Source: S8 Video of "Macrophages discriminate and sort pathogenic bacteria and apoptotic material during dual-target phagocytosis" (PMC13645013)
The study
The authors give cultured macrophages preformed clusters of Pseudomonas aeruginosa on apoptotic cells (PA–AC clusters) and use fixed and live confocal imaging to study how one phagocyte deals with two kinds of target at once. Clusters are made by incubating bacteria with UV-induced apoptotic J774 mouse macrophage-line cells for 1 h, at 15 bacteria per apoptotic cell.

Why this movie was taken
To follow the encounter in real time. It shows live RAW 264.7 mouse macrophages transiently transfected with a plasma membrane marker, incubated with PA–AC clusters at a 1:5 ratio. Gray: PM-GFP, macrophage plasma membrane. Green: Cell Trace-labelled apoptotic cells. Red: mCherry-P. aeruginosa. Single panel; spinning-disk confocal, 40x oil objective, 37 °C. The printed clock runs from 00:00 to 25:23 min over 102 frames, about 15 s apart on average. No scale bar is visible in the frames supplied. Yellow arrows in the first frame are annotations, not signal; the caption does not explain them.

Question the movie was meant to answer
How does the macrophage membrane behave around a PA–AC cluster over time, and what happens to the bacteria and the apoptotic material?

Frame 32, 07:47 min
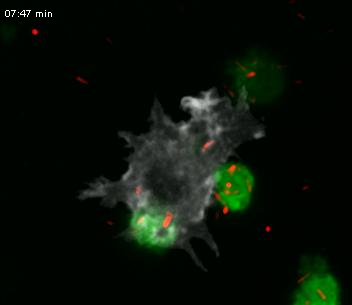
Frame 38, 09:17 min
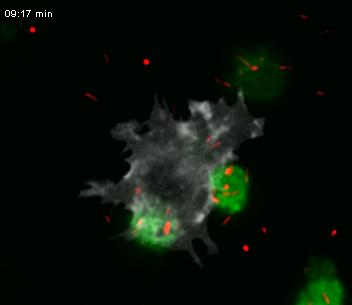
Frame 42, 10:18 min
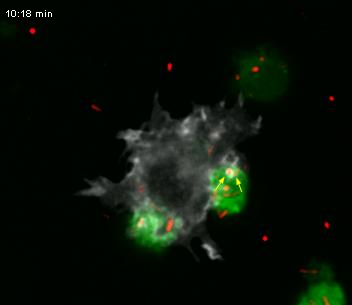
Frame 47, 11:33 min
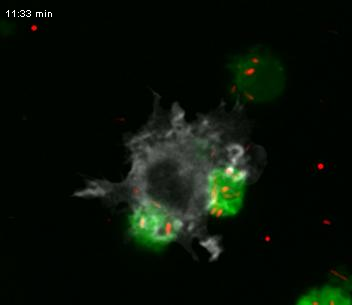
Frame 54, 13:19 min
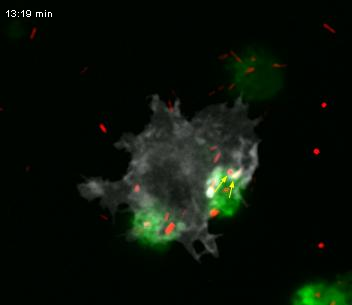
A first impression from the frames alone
Macrophage membrane may reach into the apoptotic body to collar embedded bacteria. Frames: the PM-GFP collar and the sleeve on the neighbouring rod overlap the CellTrace outline, while the outline just around them stays largely bare. They appear as local structures around the rods and not as a continuous cup over the body. Inference: macrophage membrane may invaginate or break into the corpse along the bacterium, a targeted extraction different from peeling rods off a surface. One plane cannot distinguish this from membrane lying over rods on the top surface.

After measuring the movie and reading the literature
Macrophage wraps a bacterium lodged in a corpse
In the one encounter measured in this movie, a macrophage forms a tight membrane ring around a single bacterium at the rim of a dying cell, a kind of event the authors already describe, but one focal plane cannot show whether the membrane entered the corpse or lay in a dent on its surface.

The deciding test cannot be run: this movie is one plane with no label for the corpse's own membrane. So whether the macrophage reaches into the corpse stays open. What can be checked is the ring.

The ring is real, in 1 of 1 event measured. The blue channel isolates PM-GFP, and on one rod it climbs from at most 18 in sampled frames 20-38 to 105 at frame 40 and about 197 at frames 44-45. It looks closed around the bacterium at frames 41-43. Corpse around an uncollared rod stays at 3-9, so this is not bleed-through. For about two minutes the free right and lower rim is nearly bare, although the macrophage-facing rim already carries signal. From about frame 51 membrane runs along the whole upper and left rim, so 'no continuous cup' expires within the stated window.

'Inside' is weaker. Dye 6-9 px from the rod is 10-39 outward and 86-114 inward up to frame 51, which places the ring at the rim. Against this, a nearer annulus still holds outward dye of 33-62 in frames 41-43. Dye at the spot falls from 66-81 to 39-49 in frames 44-49, with a partial rebound to 65 at frame 42. That fits a notch or gap but does not prove one. Focus also shifts as the ring appears.

Two companion movies bear on it, with one event each. In S9 the label is in the macrophage only, and at frame 15 the actin cup has corpse dye in all eight surrounding sectors; it opens to one side at frame 16, and a long rod is at the corpse edge by frame 23. This counts somewhat against a purely rim position. In fixed stack S7, actin surrounds rods well within the corpse profile, but that stain does not separate macrophage from corpse.

The authors report the event. They describe S8 as membrane surrounding bacteria and pulling them from the cluster, S9 as a protrusion through openings that forms a cup around a bacterium within the cluster, and say extensions penetrate corpses. Lifting one adherent bacterium by membrane pushed beneath it is known for E. coli on coated surfaces (PMC3791455).

My best reading is a phagocytic cup around a rim-embedded rod, reached over or through a local gap (about 60%). Extraction of this particular rod is inferred, not tracked. Breach or deep indentation of an intact corpse membrane is the only part left as new; nothing here tests it, and I give it about 10%.

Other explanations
1) Membrane lies over or around a rod on the upper surface and axial blur overlays CellTrace (about 23%). For: focus shift at frames 40-41, the lamella appearing beside it in frames 43-53, and the authors' wording for S8, spreading over the surface. Against: a hollow ring around the rod in frames 41-43 and 49-53, and the dye dip; neither excludes it in one plane. 
2) The macrophage invaginates or ruptures an otherwise intact corpse membrane (about 12%). For: S9 frame 15 is enclosed by dye in plane; S7 actin around rods inside the profile. Against: S7 actin may be the corpse's own; the paper attributes access to pre-existing gaps. Untested: no corpse-membrane label. 
3) Display saturation or crosstalk makes the collar (about 2%). Against: uncollared corpse PM 3-9 and unclipped pixels agree. Remaining few percent: something else.

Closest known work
Nearest, opened: PMC13645013 (the source). Same event and nearly the same reading, with access through gaps. Left as new: only breach or indentation of an intact corpse membrane, which is untested.
PMC3791455 (opened): a macrophage lamellipodium pushes beneath surface-bound E. coli, detaches it, then a cup forms. Same: local lift-off of one adherent bacterium. Different: coated substrate, not a corpse.
PMC7262594 (opened): Drosophila macrophages reach out with filopods to draw in corpse debris. Different: no bacteria.
PMC5158079 (opened): P. aeruginosa binds apoptotic and necrotic cells and is taken up with them by epithelial efferocytosis; no selective extraction in the passages read.
PMC7841155 (search opening only): macrophages ingest both P. aeruginosa and apoptotic cells.
PMC4786427 (search opening only): intracellular bacteria pass between cells with trogocytosis; different setting.

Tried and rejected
Rejected crosstalk or compression as the source of the ring, and saturation as the sole cause of the dye dip (unclipped pixels). Automatic rod tracking in a check jumped to yellow arrows or other rods from frame 41; those rows were discarded. A check and 22 peak positions for frames 40-41 partly caught the ruffle above the collar, so no depth is claimed there. The S9 measurement in a check was caught by arrows and replaced by the hand-seeded a check. Depth within the outline depends on threshold and the notch, so directional dye was preferred. Red loss at the collar was not interpreted because red clips.

